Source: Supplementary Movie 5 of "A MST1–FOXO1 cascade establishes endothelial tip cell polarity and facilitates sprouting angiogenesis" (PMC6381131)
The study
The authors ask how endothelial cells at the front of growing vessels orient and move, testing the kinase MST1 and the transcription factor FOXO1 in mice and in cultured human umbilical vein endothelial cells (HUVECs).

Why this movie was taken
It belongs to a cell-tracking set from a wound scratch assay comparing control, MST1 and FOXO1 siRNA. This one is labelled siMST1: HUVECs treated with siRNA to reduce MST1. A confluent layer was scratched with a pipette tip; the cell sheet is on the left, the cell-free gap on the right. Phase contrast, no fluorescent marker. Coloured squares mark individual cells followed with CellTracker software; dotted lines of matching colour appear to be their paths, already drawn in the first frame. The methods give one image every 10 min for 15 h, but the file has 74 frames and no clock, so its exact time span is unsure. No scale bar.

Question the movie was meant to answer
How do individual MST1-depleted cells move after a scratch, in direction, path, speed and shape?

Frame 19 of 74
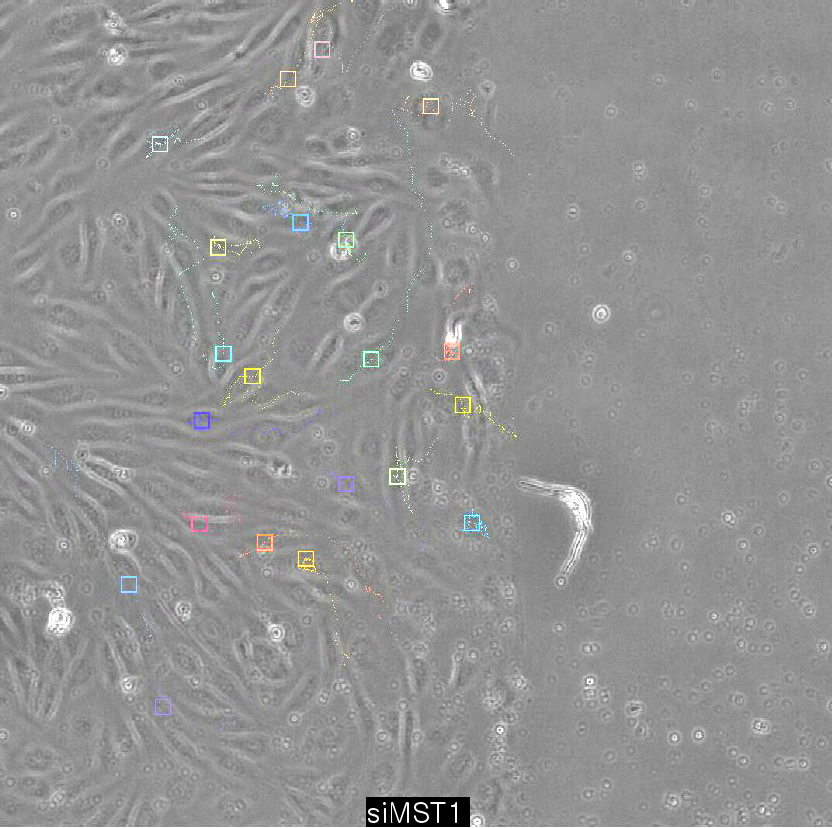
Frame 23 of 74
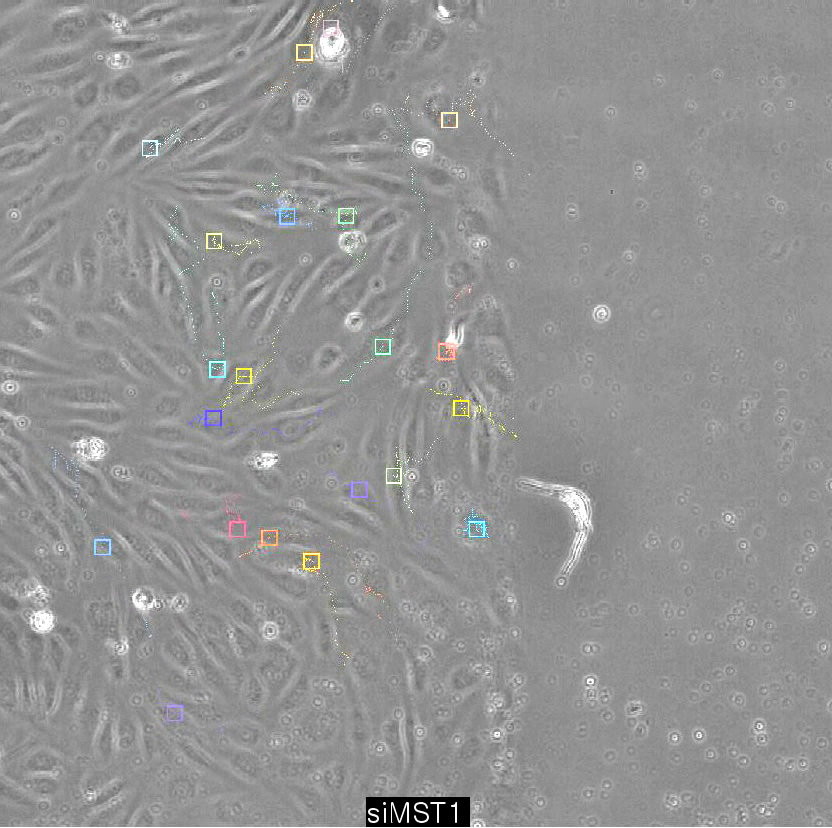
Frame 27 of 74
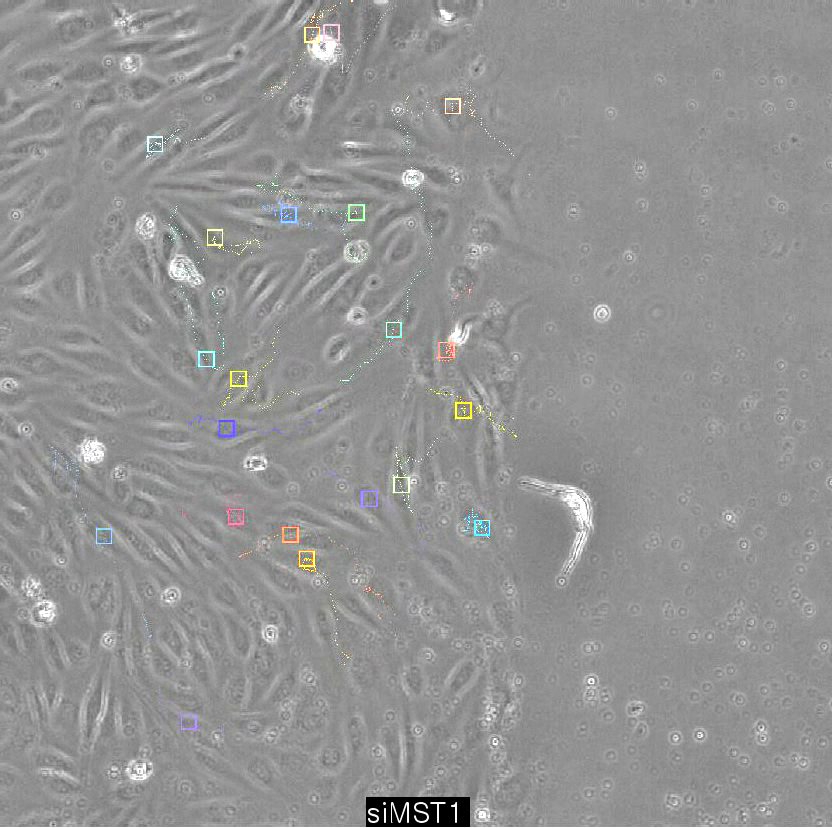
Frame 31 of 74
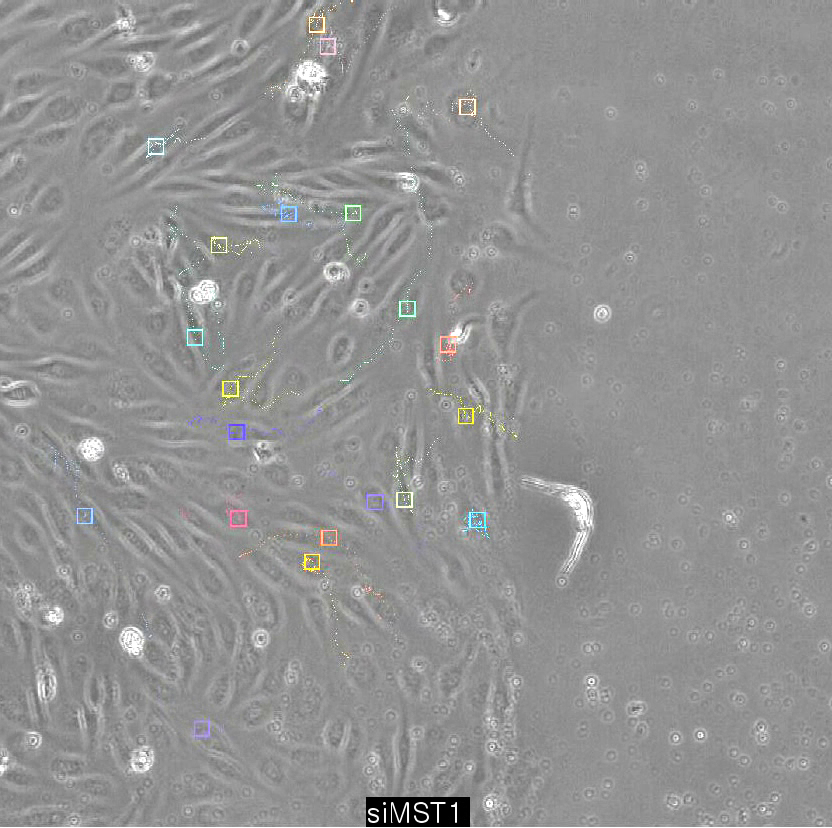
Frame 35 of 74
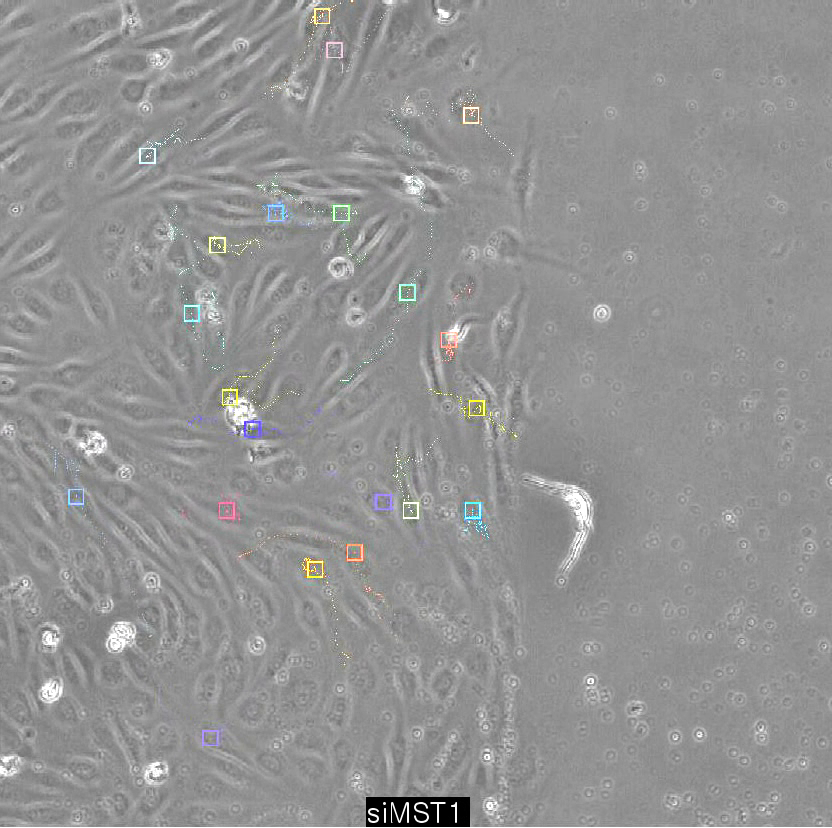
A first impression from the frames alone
Two followers meet, one reverses almost completely, and they separate along the wound. Seen: for about 38 frames one follower travels along the wound axis while the second moves gapward and converges on it. They sit roughly a cell width apart around frames 30-45. The second turns transiently bright-edged near frames 44-45. The first then retraces its direction along the wound while the second continues the opposite way, so they are well separated by frame 57. The notes recorded the separation but not that it followed a long convergence. Known: contact inhibition of locomotion makes some colliding cells retract and repolarise. Inference: collision-driven repolarisation inside a nominally cohesive monolayer could explain opposing streams. Polarity would then not simply be lost; it would be reset by neighbours. The link to MST1 is a guess.

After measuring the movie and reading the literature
A cell division mistaken for a collision bounce
Two vessel-lining cells seemed to meet and bounce apart, but one of them was dividing and its tracking box then followed one daughter, while the other cell had already turned back more than an hour earlier for a reason that this single event cannot settle.

Two tests needed for a causal claim were not achieved: neighbour turning around many divisions, and the same in control cells. What follows rests on one pair in one field.

The movements are real. The pale-boxed cell went 36 px along the wound from frame 19 to 38, then 43 px back by frame 57; the lavender-boxed cell came from deeper in the layer. They were 15-28 px apart during frames 34-48 and 82 px at frame 57. Stage drift is negligible.

The collision reading misses that the second cell was dividing. It rounds, turns bright at frame 43, shows two compartments at frame 44 and cleaves at frame 45. Supplementary Movie 2 is the same field, flipped and without boxes (116 patches, median residual 2.5 px), and shows the division plainly. The lavender box then follows the lower daughter; its unmarked sister goes the other way. The second cell's departure, about half of the separation, is thus a newborn daughter's path.

The first cell's turn is a separate matter. It comes at Movie 2 frames 85-89, some 80-100 minutes before the two-compartment stage, so cleavage cannot have started it, though two thirds of the return came later. Contact was not new: the boxes were within about 35 px from frame 27. Tissue on the gap side and above began moving in the new direction at about the same time, which favours local streaming. Against that, tissue above had moved that way hours earlier without a turn, flow farther along the edge was mixed, and the measure underestimates speed.

Contact inhibition is unsupported but not excluded. Sharp turns in siMST1 tracks were commoner near another tracked cell (0.155 v 0.023), but this was not clear of a shift null (p=0.09) and was absent in the siFOXO1 movie (0.088 v 0.103); the control movie gave no close samples. A box swap at frames 40-44 is also possible.

The paper already reports low persistence and scattered direction after MST1 loss, and Supplementary Fig. 8c draws these tracks. Endothelial divisions are known to move neighbours, and HUVEC sheets can form opposing streams.

Verdict: an ordinary division, read as one partner of a collision, beside a turn of unproven cause. In this one track, CellTracker continues through a division as a daughter; whether that affects the published persistence values was not measured. No link to MST1 is shown.

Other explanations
Causes of the first cell's turn:
1. Pre-mitotic rounding or daughter spreading (about 15% as starter; likely contributor after f45). For: the neighbour was already broad and round by f36-40; two thirds of the return follows division. Against: the turn starts 80-100 min before division.
2. Contact inhibition of locomotion (about 12%). For: outlines abut; the turn happens while close; in siMST1 tracks sharp turns (>135 degrees) were commoner near another tracked cell, 0.155 v 0.023. Against: that excess is not clear of a shift null (22 v 13.7 samples, p=0.09; few autocorrelated tracks, some duplicate boxes) and is absent in Movie 6; boxes were within about 35 px from f27 and a shared border shows by about f33, an hour or more before the turn; boxes stayed within 30 px to f49; the second cell divided. Not excluded.
3. Spontaneous turn in a low-persistence sheet (about 10%). Sharp turns in 9 of 21 siMST1 tracks, 6 of 18 siFOXO1, 2 of 8 control (pieces of tracks, some duplicated, so not a comparison between conditions).
4. Box swap on the first cell at f40-44 (about 8%). For: faint nucleus, jitter. Against: smooth path, similar nucleus before and after.
5. Drifting fibre: appears at this edge at f42, after the turn. Stage drift: excluded.

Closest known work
Nearest: PMC4268690 (opened; Rossen 2014). Endothelial monolayer, 100 divisions: tissue contracts toward the site before cytokinesis, expands after, and daughters moving apart stir neighbours into vortices. Same: daughters part, neighbours move. Differs: unwounded, averaged, no MST1, window of 80 min either side; here the turn begins 80-100 min before division. Left as new: nothing beyond one unexplained turn.
PMC9120158 (opened; Leclech 2022): HUVEC sheets on grooves or under flow form antiparallel streams; flat controls swirl. Same: opposed streams in HUVEC. Differs: no scratch.
PMC3773336 (not opened; abstract): contact inhibition assay on micropatterns.
PMC6381131 (source, opened): random migration after MST1 loss.

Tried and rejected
First trace of the pale box locked on the wrong target; redone. Global registration to Movie 2 failed because Movie 5 is squeezed unequally in x and y; patch matching solved it. Reversal near a neighbour: inconclusive. Template search for further divisions gave a few in Movie 2 among many false hits and did not work in Movie 1, so the needed test, neighbour turning before and after many divisions in siMST1 and control, was not done. Track extraction in Movies 4 and 6 gave fragments, so rates between conditions are not compared.

